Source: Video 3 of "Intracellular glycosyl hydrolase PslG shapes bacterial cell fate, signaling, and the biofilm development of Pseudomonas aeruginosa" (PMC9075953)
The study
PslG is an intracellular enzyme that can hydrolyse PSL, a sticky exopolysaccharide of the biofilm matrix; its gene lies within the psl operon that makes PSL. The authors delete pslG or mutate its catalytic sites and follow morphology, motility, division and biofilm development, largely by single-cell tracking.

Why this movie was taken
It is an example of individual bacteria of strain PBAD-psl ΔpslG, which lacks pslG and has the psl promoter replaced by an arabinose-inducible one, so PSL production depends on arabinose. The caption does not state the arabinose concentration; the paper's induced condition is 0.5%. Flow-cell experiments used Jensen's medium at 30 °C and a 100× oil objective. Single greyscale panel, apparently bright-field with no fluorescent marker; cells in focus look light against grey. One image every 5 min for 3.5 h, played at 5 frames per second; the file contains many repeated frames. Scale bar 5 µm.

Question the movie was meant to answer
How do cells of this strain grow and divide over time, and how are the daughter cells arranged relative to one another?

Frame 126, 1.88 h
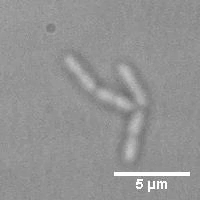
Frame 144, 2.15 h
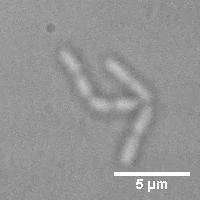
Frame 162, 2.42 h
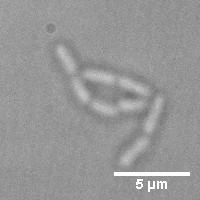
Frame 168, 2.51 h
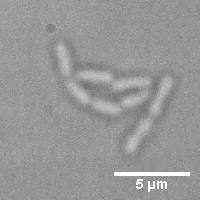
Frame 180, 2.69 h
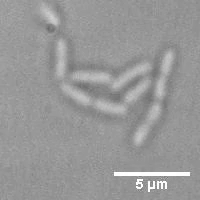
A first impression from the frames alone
Sister links tend to open where a foreign cell pole has been sitting in the junction. Seen: the visitor chain's tip lies at the founder sisters' junction from about 1.7 to 2.4 h, and that link becomes offset at 2.51 h. A bystander rod has its pole beside the newest founder junction from 2.79 to 2.96 h, and by 3.05 h a rod lies between the separated halves. At 3.50 h a short rod appears with one end close to the visitor's outermost junction, and the two arm cells there are now staggered. Other links without an inserted pole hold through strong folding. Counterexamples: the visitor junction pressed by a founder pole from 2.51 h folded but held, and the link between the folded founder cell and its sister failed with no clear wedge. Inference: final parting without PslG may be a mechanical event helped by neighbours wedging in, rather than a timed step of each cell cycle. In the third case the rod's arrival and the stagger fall in one interval, so order is unknown.

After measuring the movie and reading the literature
Wedging neighbours not shown to part sisters
In one movie of bacterial chains lacking the enzyme PslG, two of five sister links that opened had another cell's tip beside them beforehand and three did not, while the link pressed longest held, so the movie does not show that neighbours wedge sisters apart.

Without PslG, dividing P. aeruginosa sisters stay joined and form chains. The first reader proposed that links tend to open where another cell's pole sits in the junction. The tests this needs, a comparison with matched untouched junctions and faster imaging, could not be run: this is one movie with five openings at 5-min steps. I checked the distinct images (40, each repeated) around every opening.

A foreign pole lay within 1 µm beforehand in 2 of 5 openings. At the founder junction, the visitor's tip stays 0.7-1.0 µm from the gap for about 40 min before the sisters become offset. But the gap had already grown from 0.59 to 0.79 µm with the tip still 1.3 µm away, and did not grow during most of the dwell. The fold between sisters rose from 38 to 123 degrees. At the second junction a bystander pole touches the flank and the link kinks; the halves are apart in the next image, where the rod between them cannot be identified with certainty.

The third cited case fails. Frame 228, missing from the reader's sheets, shows the arm cells already staggered with the nearest foreign pole 1.7 µm away; the rod arrives at 234. The rod is probably the tip cell of the other arm (25 and 26 px long before and after), which had just broken away with no pole within 1.8 µm, although a bystander had touched its side 15-20 min earlier. The folded founder cell also parted with no pole within 1.4 µm in the images measured. The junction exposed longest, about 65 min, held while folding to about 116 degrees.

In Video 2 (ΔpslG), two clusters viewed by eye agree: an isolated pair slides side by side with nothing near, and a junction entered by a pole does not open widely. Videos 4 and 5 contain added enzyme and are no test.

The simplest account is a compliant link failing under bending and pulling, and the paper itself says chains in this movie can break by bending. I hold this at about 55%, since it too has exceptions: one nearly straight link opened, a strongly folded one held, and gap did not follow fold during the dwell. Cause and force are untested. Buckling sisters and mechanical link failure are known elsewhere.

What is seen is that links in this field open and cells shift. That neighbours help is not supported; a fulcrum role at one or two junctions is merely not excluded.

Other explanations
(1) Neighbour wedging as a general aid to opening. For: 2 of 5 openings had a pole within 1 µm; the final founder opening ended a dwell; the visitor gap rose once as a pole arrived. Against: founder gap widened before contact and not during the dwell; event 3 order reversed; 2 further openings without a near pole; longest-exposed junction held. About 10%. 
(2) Pulling or detachment by motile cells alone, without bending. For: cells leave abruptly between images (right-arm tip 222-228; lower founder chain 198-210); twitching of this strain is reported as unaffected. Against: not tested; no pilus mutant; fold rose first in 4 of 5. About 20%. 
(3) Timed final separation in each cell cycle. For: the founder link, the oldest, did open. Against: the visitor junction outlived younger ones that opened. About 5%. 
(4) Flow shear. For: medium flows in the cell. Against: parts leave in different directions (founder chain right, right-arm tip left). Flow direction unknown. About 10%. 
(5) Artefact of 5-min sampling or cell identity. Endpoint error is about 0.1 µm, less than the staggers, but events 2 and 4 fall in the ambiguous 198-204 interval. Low for openings, high for the cause of those two.

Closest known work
Nearest: PMC9075953 (source, passages opened): same movie, breakage by bending reported. Left as new: only the unproven idea that a foreign pole matters. 
PMC5856753 (opened): E. coli and P. aeruginosa; polar adhesion makes elongating sisters buckle and reposition, and growing neighbours can detach cells. Same mechanics; bonds are to the substrate, not a sister link. 
PMC6519844 (opened): model of IgA-enchained daughters with fixed or force-dependent link breaking. Same idea of link failure; different glue, and flow as the force. 
PMC4999543 (opened): mechanical daughter separation in Gram-positives, with mode scored by number of neighbours; wall fracture, not seen in the Gram-negatives surveyed. 
PMC6533293 (search abstract only): buckling in chaining B. subtilis. 
Eight searches returned no paper on foreign poles wedging sister junctions; that is a limited search.

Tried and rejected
Founder gap against tip distance gave rho -0.72, but fold gave 0.72 and within the dwell both vanish (-0.04 with time; -0.28, p 0.51 with fold), so neither cause is isolated. This also counts against bending as a smooth driver of that gap. Hazard comparison not run: too few openings. The reader's 0.5 µm criterion is never met in measured distances (nearest 0.68 µm), so a looser 1 µm was used after seeing the data. Videos 4 and 5 rejected as tests (PslG added). The folded-founder gap at 198 (0.46 µm) uses a cell split by the mask and is unreliable; at 192 it was 0.96 µm. Foreign cell flanks were not measured, only poles.

